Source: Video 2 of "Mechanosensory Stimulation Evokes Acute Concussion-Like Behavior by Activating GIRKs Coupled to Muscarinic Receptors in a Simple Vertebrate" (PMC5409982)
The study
The authors use newly hatched, two-day-old Xenopus laevis tadpoles (stage 37/38), which have a small and well-described nervous system, to study how mechanical stimulation of the head affects motor behaviour. They combine behavioural filming with electrical recordings.

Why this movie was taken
It shows the set-up used to imitate a tadpole's head meeting a solid surface, under controlled conditions. One tadpole is physically restrained, pinned through its notochord with three etched tungsten pins onto a Sylgard stage. A glass rod with a small blob at its end (100–400 µm across), attached to a speaker membrane, is driven by half-cycle sinewave current to tap the head. Swimming is started by dimming an LED light. It is an ordinary light video in a single view; no fluorescent marker or genetic modification is described. The paper gives camera rates of 120 or 240 frames per second for natural swimming; the rate and playback speed of this file are not stated, nor whether it shows single or repeated taps. No scale bar or clock is visible in the first and last frames.

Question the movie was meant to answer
Does tapping the head with the rod affect the movement of the restrained tadpole, and if so, how and when?

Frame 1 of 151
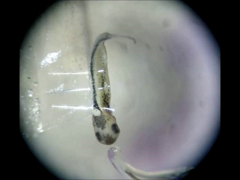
This hatchling tadpole swims using a small circuit in the hindbrain and spinal cord. From other work, excitatory interneurons there drive motor neurons on one side while commissural inhibitory neurons silence the other, so segmented muscle blocks contract in alternation and bends travel from head to tail. The pineal eye detects dimming and can start this rhythm, whereas trigeminal neurons innervating head skin and the cement gland report touch and pressure. In earlier studies, pressure on the head stopped swimming through GABAergic hindbrain neurons, but head touch can also trigger swimming (PMC8699619). The experiment asks which effect a brief tap has, and whether it depends on what the animal is already doing.

At present the trunk is held by three pins through the notochord, leaving the head and tail free. The tail is strongly flexed away from the stage, its thin end almost at right angles to the trunk with a hooked tip. Its outline is crisp rather than blurred, which suits a still animal, so this may be a resting curvature; a swimming bend caught at its turning point, or a held contraction, cannot be excluded from one frame. The glass blob sits just beyond the snout with a narrow gap, so the trigeminal endings are apparently not being pressed yet, and this flexion cannot be assigned to a tap.

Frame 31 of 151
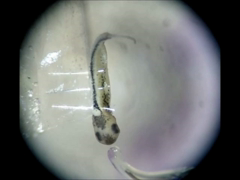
The tadpole is motionless, with its swimming circuit apparently silent. The tail keeps the same right-angle bend and hooked tip, and the head and trunk do not move at all. Most of this stretch, though, is one held image rather than live filming, so its length says little about how long the animal has been quiet. That the bend is a resting posture rather than a swimming stroke is likely from its sharp outline and lack of change, but live frames are needed to prove it. The bend is probably passive, set by the pinning or by the body's own curvature, although steady one-sided muscle tone cannot be excluded.

The blob stays just short of the snout and the head is not displaced, so there is no sign that the trigeminal endings have been pressed. Such quiescence is normal, since hatchlings spend most of their time inactive. It gives a resting baseline: any later movement can be timed against rod contact or dimming.

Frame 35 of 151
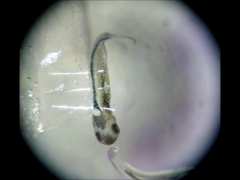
The tadpole stays at rest: trunk, head and bent tail hold the same positions through all these frames, with no twitch or travelling bend. The motor neurons are therefore probably still not driving the swimming muscles, although weak activity too small to move the body would not show here. The unchanged tail bend again favours a held posture over a swimming stroke.

Neither expected trigger has visibly arrived. The glass blob remains just short of the snout without displacing it, so the trigeminal touch endings have probably not been pressed, and there is no clear drop in illumination to excite the pineal eye, though automatic exposure could hide a small one. The quiet baseline simply continues, and says nothing yet about how a tap affects movement.

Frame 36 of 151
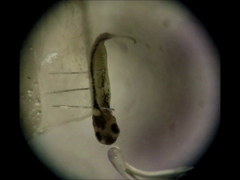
The tadpole has just received its cue to swim but has not yet moved. The incident light drops between these two frames: glare disappears from the pins and stage, and head and trunk darken together. That is presumably the LED dimming, with the remaining light coming from another source. The darker skin is not melanophores spreading pigment, which takes minutes.

In earlier studies of this stage, pineal photoreceptors release ganglion cells from inhibition when light falls. Those cells then fire and, through neurons in the diencephalon and midbrain, excite the hindbrain neurons that drive swimming. That relay is probably starting now but cannot be seen here. The trunk and bent tail hold the same posture, as expected if the delay through phototransduction and the relay outlasts one frame.

The glass blob has not advanced and the snout is undisplaced, so if swimming follows, dimming is the likelier trigger than touch.

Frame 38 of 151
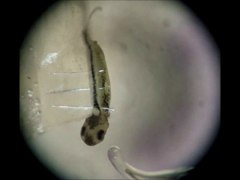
The tadpole has started to move, probably the first bend of a dimming-evoked swim. It was still in its resting posture in the last fresh view, taken as the light fell; the frame between merely repeats that view. Now the snout has swung toward the stage by about half a head length and the tail has opened from its right-angle bend into a nearly straight line, while the pinned trunk hardly shifts. Head and tail moving to the same side suggests that motor neurons have fired the muscle blocks facing the stage. One posture cannot show the left-right alternation that defines swimming, so a single flexion or the start of struggling remains possible.

The glass blob has not moved and the head has turned away from it, making touch an unlikely trigger. Light is returning to the pins and stage but is still below its earlier level, so the dimming was brief. Movement began somewhere within about two frames of it. In other work the pineal route takes 70–110 ms from dimming to motor output (PMC9810627); if that holds here, these frames are not heavily slowed. Spontaneous onset cannot be excluded.

The tail's rapid release also shows that its earlier bend was a resting posture muscle could overcome, not one fixed by the pins.

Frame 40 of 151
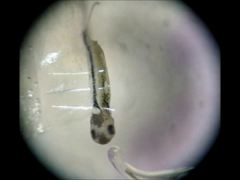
The tadpole is still moving, and its body is now passing through a different phase of bending. The head, which had flexed toward the stage, has swung back in line with the trunk, while the tail has not returned to its resting right-angle bend and is slightly straighter. Simple relaxation of the whole body should have restored both, so some muscle is probably still being driven. Front and rear out of step could reflect a bend travelling tailward, with motor neurons farther back firing later, but the head has not crossed to the opposite side, so left-right alternation is not yet shown.

The posture did not change in the first step, then jumped in the second; the unchanged frame repeats the one before it. Jumps this large between fresh views mean that the body's path between them is unseen.

The returning head has narrowed its gap to the glass blob, but the blob is stationary and no contact is visible, so touch still does not explain the movement.

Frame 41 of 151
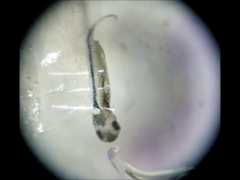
The tadpole has reversed its bend, which makes swimming more likely than a single flexion. The head has swung from in line with the trunk to the side away from the stage, and the tail has left its nearly straight position and curved to that same side, while the pinned trunk stays put. Muscle blocks on the side opposite the first flexion are probably now contracting. In other work on this stage, commissural inhibition holds the opposite side silent, and its neurons then fire on rebound, which would produce such a switch.

However, the tail rested bent this way, so elastic recoil toward the resting posture could explain part or all of the reversal. A further swing toward the stage would separate these possibilities.

The snout now lies nearly in line with the glass blob, but a gap remains and the blob has not moved, so this reversal happened without a visible tap.

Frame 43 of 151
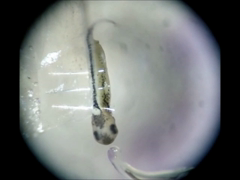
The tadpole is still bending, again with its front and rear out of step. The head has turned back from the side away from the stage to nearly in line with the trunk, while the tail has curled further away from the stage into a deeper arch. This repeats the earlier lag between head and tail, as expected if the motor neurons fire in sequence from head to tail and each bend travels down the muscle blocks.

However, the tail is also approaching its resting bend, so the whole body settling back to rest could look similar. Only another swing toward the stage would show a second cycle.

All the change came in the second step; the first is probably another duplicate frame. With such uneven sampling, successive postures could come from different cycles, so neither swim frequency nor wave direction can be read securely.

The glass blob has not moved. The returning snout is close to it without visible contact, so the trigeminal endings have probably not been pressed.

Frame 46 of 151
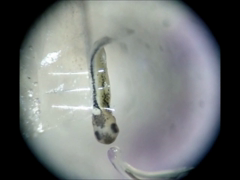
The tadpole is still actively bending. Its rear trunk and tail base flex more sharply away from the stage in two visible jumps (the middle frame is probably a duplicate), and the blurred outer tail suggests fast movement. The muscle blocks on the inside of this bend are probably contracting, while the thin tail tip, curved the opposite way, may trail because of water drag or belong to an earlier bend. The head moves only slightly, away from the stage.

The bend now reaches into the rear trunk, closer to the head than the previous arch. A tailward wave should shift a single bend the other way, so this may be a new bend in a later swim cycle. Struggling is another possibility, since in other work its bends travel tail to head and sustained holding can evoke it. Sparse sampling cannot separate them, and a return toward the resting bend may contribute; no second swing toward the stage is visible.

The blob remains still and clear of the snout, so the movement continues without a visible tap.

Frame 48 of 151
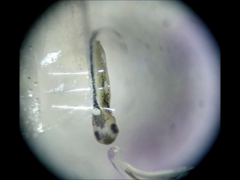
The tadpole has come out of the rear-trunk bend: over two successive steps the rear trunk straightens and the curve away from the stage now lies in the tail, whose thin end arches over instead of trailing the opposite way. If these views fell within one cycle, the bend would have moved tailward, as expected when motor neurons farther back fire later. That would favour swimming over the struggling I raised last time, since struggling bends travel toward the head in other work. But the posture changes so much from one fresh view to the next that the views may come from different cycles, and then their order says nothing about wave direction.

The head stays almost still, turned slightly away from the stage, and no new flexion toward the stage is visible. The tail's curve also resembles its resting bend, so muscle on the inside of the rear-trunk bend could simply be relaxing and letting the body recoil. The blurred tail suggests it has not yet settled.

The blob remains still and separated from the snout, so a tap did not cause this straightening.

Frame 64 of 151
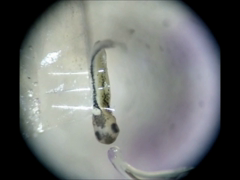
The tadpole is now bending rhythmically, so its swimming circuit is sustaining activity well after the brief dimming. The rear trunk flexes away from the stage again and again, at least four times in this stretch, and between flexions it straightens, fully in some views and partly in others. It ends sharply flexed, having been nearly straight one view earlier, with the tail blurred and its tip trailing the opposite way. A body merely recoiling to rest would not keep leaving that posture, so I drop the passive-settling explanation from earlier notes.

In other work, the hindbrain excitatory interneurons keep such swimming going without further input, by exciting one another through NMDA receptors and firing on rebound from each cycle's inhibition (PMC8699619). That is probably happening here. The strokes look lopsided, perhaps because of the resting bend and pins, so active contraction on the stage-facing side remains inferred. The body often goes from one extreme to the other between successive fresh views, so the true rhythm is close to or faster than the sampling and its frequency is hidden.

The head now makes only small swings, far smaller than at the onset, and the blob stays still and clear of the snout: this is swimming before any visible tap, the state in which a tap could be tested for stopping it.

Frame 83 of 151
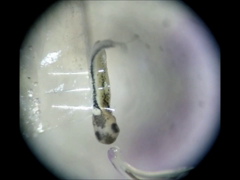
The tadpole keeps swimming long after the light cue. Its rear trunk moves repeatedly between a bend away from the stage and a nearly straight posture, with many reversals in this stretch and often one from each fresh view to the next. The last part is typical: full bend, straight again, then the full bend it holds now. Each full bend reaches about the same depth, with no sign of the rhythm fading, so the excitatory interneurons are probably still driving the motor neurons cycle after cycle. The thin tail tip again trails the opposite way, as expected when bends pass backward and water drags on the fin.

Because the posture can reverse between neighbouring views, a cycle may be completed within a few of them or fewer, and the frequency still cannot be read.

The head makes only small swings and the blob stays clear of the snout throughout, with no tap in any frame. Uninterrupted bending suggests that the trigeminal pathway has not engaged the GABAergic stopping neurons, so self-sustained swimming is still the baseline for testing a tap.

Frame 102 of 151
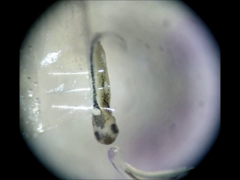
The tadpole is still swimming, and nothing yet suggests that its motor rhythm is failing. The rear trunk swings between the full bend away from the stage and a nearly straight posture at least six times in this stretch, often from one fresh view to the next, and is now almost straight, with the curve lying farther back in the blurred, arched tail. Full bends and full straightenings both keep appearing, so the muscle blocks are probably being driven cycle after cycle without clear loss of strength. The straight posture need not mean weaker drive, since it can be one phase of a normal cycle.

The pinned body makes no headway, yet the circuit keeps running, which suggests that steady restraint of the trunk alone does not stop it. In other work, such swims slow and can stop by themselves as adenosine accumulates, and sodium pumps activated by the swimming hyperpolarize many neurons (PMC8699619, PMC9616794); no such slowing can be measured here.

The snout shifts only slightly, and the blob remains still without visible contact, so the tap's effect is still untested.

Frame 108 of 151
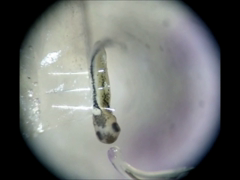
The tadpole is still swimming at full depth. The rear trunk goes from straight to bent away from the stage, is seen bent again with the tail tip flicked the opposite way, straightens, and then bends into a posture much like the earlier one. The head is turned slightly away from the stage in some bent views and has swung back in another, so front and rear are out of step. That suits a bend travelling along the body, produced by motor neurons firing in sequence, better than the whole body flexing at once. Which way the bend travels cannot be read, because neighbouring views may belong to different cycles, so this does not by itself separate swimming from struggling.

The similar posture returning after four frames is not a measure of the swim cycle: over the whole bout such returns follow no fixed interval, as expected when the sampling is uneven and too coarse for the rhythm.

The bend is as deep as before, so the circuit's drive is probably undiminished. The blob stays still, and no contact with the snout is visible even as the head swings nearer to being in line with it, so the touch pathway is still untested.

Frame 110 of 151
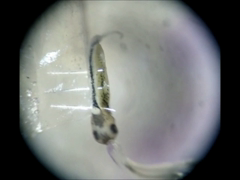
The tadpole has now been tapped on the snout while still swimming, the first contact in this movie. The blurred glass blob has closed the gap and overlaps the front of the head, beside the midline. The pins and the trunk they hold shift slightly with it, suggesting that the tap's force passes through the held body. The head is displaced a little toward the stage, though part of that could be its own swing.

Deforming the skin here should excite trigeminal endings. In other work, brief touch excites one set of trigeminal neurons that can start swimming, while pressure excites another set that drives the GABAergic hindbrain stopping neurons (PMC8699619). Which pathway this short tap engages cannot be seen.

The rear trunk has straightened and the curve now lies in the tail, but similar postures also occurred during undisturbed swimming, so it is not yet a response to the tap. Stopping would mean a return to a steady resting bend; further alternating bends would mean swimming survived.

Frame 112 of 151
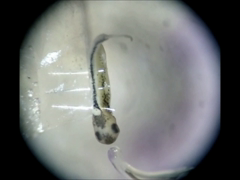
The tadpole may have stopped swimming at this tap. With the blob withdrawn, the tail has returned to nearly its pre-swim posture, a right-angle bend away from the stage with a hooked tip, and its outline is sharper than during most swimming strokes. The head has sprung back roughly into line with the trunk, as expected once the push ended. Contact appears in only one distinct view, since the middle frame is probably a duplicate, so the skin was deformed only briefly.

In other work, trigeminal neurons excited by head pressure recruit GABAergic hindbrain neurons, whose axons inhibit spinal neurons through GABA-A receptors and can end swimming within about a cycle. If that happened here, the motor neurons fell silent and the relaxed muscle blocks let the body recoil.

However, one still-looking posture could be a passing phase of a swim cycle. Only if it holds through the next frames is stopping established; renewed bending would show the rhythm survived.

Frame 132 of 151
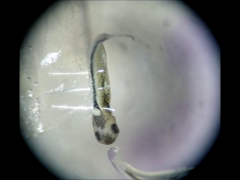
The tadpole has stopped swimming, which settles the doubt left in my last note. Trunk, head and tail hold the resting right-angle bend in every view since the tap, apart from a slight settling of the tail tip and a minute drift of the head. The tail comes to rest very close to its pre-swim bend, though not exactly on it. Before the tap, the rear trunk had reversed between about three of every four successive fresh views, so a continuing rhythm should have shown itself many times in this stretch.

The blob is withdrawn and stays clear of the snout, so the quiet outlasts the contact. That fits a self-sustaining circuit: probably, trigeminal input drove the GABAergic hindbrain neurons to inhibit the swimming network briefly, the excitatory interneurons lost their mutual feedback, and nothing remained to restart it. In other work these stopping neurons are best known from sustained pressure; here a brief tap seems to suffice, though the movie does not identify the neurons.

Spontaneous stopping cannot be excluded from one trial, but deep bends continued until contact and rest followed within about two frames, making coincidence less likely.

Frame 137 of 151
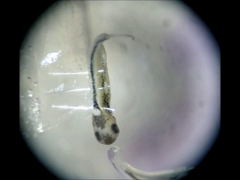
The tadpole remains at rest, with head, trunk and hooked tail unchanged, so its swimming circuit is probably still silent. The last few views of this stretch repeat a single image, so they add nothing; live rest is shown for a little over 20 frames after the tap. During swimming the rear trunk seldom kept one posture for more than two fresh views, so a pause within the same bout is unlikely, though a later restart cannot be ruled out. The head contact has also not been followed by a delayed bout in the time shown, although touch can start swimming in resting animals in other work.

The blob stays clear of the snout and the light does not visibly dim, so neither the trigeminal nor the pineal pathway has received an obvious new stimulus. The lasting rest fits a self-sustaining rhythm that stays off once interrupted, but it cannot show whether inhibition from the GABAergic hindbrain neurons has already ended.

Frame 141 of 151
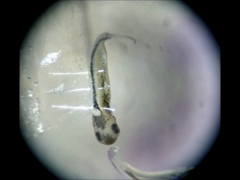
The tadpole did not move here: the film has cut back to its resting state from before the dimming. Head, tail base and hooked tip all return in one step to exactly their pre-dimming positions, and the overall light level and tint step back to their pre-dimming values at the same moment. A twitch or a nudge would shift the body without resetting the illumination, so neither weak motor neuron firing nor a second tap is needed to explain the change. The image just before the step was itself held still.

These views therefore carry no new information about the circuit after the tap. The small difference between the two states does have meaning: the body had come to rest after swimming very close to its earlier posture, but with the tail tip slightly less dipped toward the head. That is expected if relaxed muscle lets the body recoil almost, but not exactly, to the same passive curve.

The stop after the tap still stands on the live frames that followed it, with no restart seen.

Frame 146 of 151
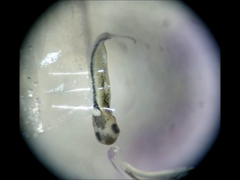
The tadpole is shown at rest with head, trunk and hooked tail unchanged, but this is still the pre-dimming state, now held as an almost unchanging image. The exact match in posture and lighting to the start of the experiment is therefore not a sign that the animal has recovered its original shape after swimming, and this stillness cannot be added to the time it stayed quiet after the tap.

The glass blob is clear of the snout and nothing dims, as before the stimulus. Whether the swimming circuit would have restarted later, and whether the GABAergic inhibition persisted or the network was simply undriven, cannot be learned from these frames.

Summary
The tadpole's swimming rhythm sustains itself once started. In other work, hindbrain excitatory interneurons re-excite one another, while commissural inhibition alternates the two sides. Pineal light input can start this rhythm, and trigeminal input from head skin can stop it through GABAergic hindbrain neurons (PMC8699619).

The file shows no clock, so times are in frames. The first 30 frames are almost entirely one held image; live frames 31–35 show the tadpole at rest with its tail bent away from the stage. The light drops at frame 36 and recovers by about frame 41. By frame 38 the head and tail swing toward the stage, followed by a reversal at frame 41. Repeated bends continue to frame 108 with no contact: from frame 49 the rear trunk reverses in 29 of 38 steps between fresh views. Dimming as the trigger favours swimming over struggling, but the sampling is too coarse to show which way the bends travel. The glass blob touches the snout at frame 110, its only visible contact. By frame 112 the body is near its resting posture, and it stays there, apart from slight settling, to about frame 134, after which the image is held. From frame 141 the film returns to the resting state from before the dimming, so those frames are not later rest. Frame rate, cycle frequency and neural activity cannot be read.

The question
In this trial, a head tap during swimming is followed by prompt stopping. Bends are still deep at frame 108, contact is visible at frame 110, and the resting posture has nearly returned by frame 112, which is within about two frames. It then holds through every fresh frame to about frame 134. No second bout or visible tap at rest appears, so whether touch could also start swimming is untested here.

The movie answers partly. The timing strongly suggests that the tap stopped swimming, but one trial without an untapped control cannot exclude spontaneous stopping. Repeated frames and the unknown frame rate prevent a latency in milliseconds, and the pathway is not visible. In the companion movie of the same study, a freely swimming tadpole also comes to rest with its head at the dish wall, which fits the same effect.

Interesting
1. The first stroke is larger than later ones. At frame 38 the snout swings about half a head length and the tail opens nearly straight; afterwards the head moves only a small fraction of that. More motor neurons may be recruited at the start. Confidence is moderate to high for the difference, since none of the dozens of later fresh views repeats it, and low for the cause; high-speed filming with ventral root recordings on both sides would test it.

2. Steady restraint by the pins did not stop swimming, yet one brief snout contact apparently did. The stopping pathway may depend on where or how suddenly force arrives. The tap also nudged the pinned trunk slightly, so head skin is not proven to be the only site stimulated. Confidence is moderate for the contrast and low for the cause. Matched taps to the head and trunk, with trigeminal nerve section or a GABA-A blocker, would separate these.

3. Almost the same right-angle tail bend returns after swimming (frame 35 before, frames 113–134 after), and strokes are lopsided around it. Intact hatchlings in other work hold the resting tail within about a degree of straight on average (PMC9810627), so this bend is unusual. Passive curvature or a mounting effect is likelier than one-sided tone, with moderate confidence. Blocking neuromuscular transmission should leave a passive bend intact; repeating the trial with the animal pinned from the other side would test for a mounting effect.

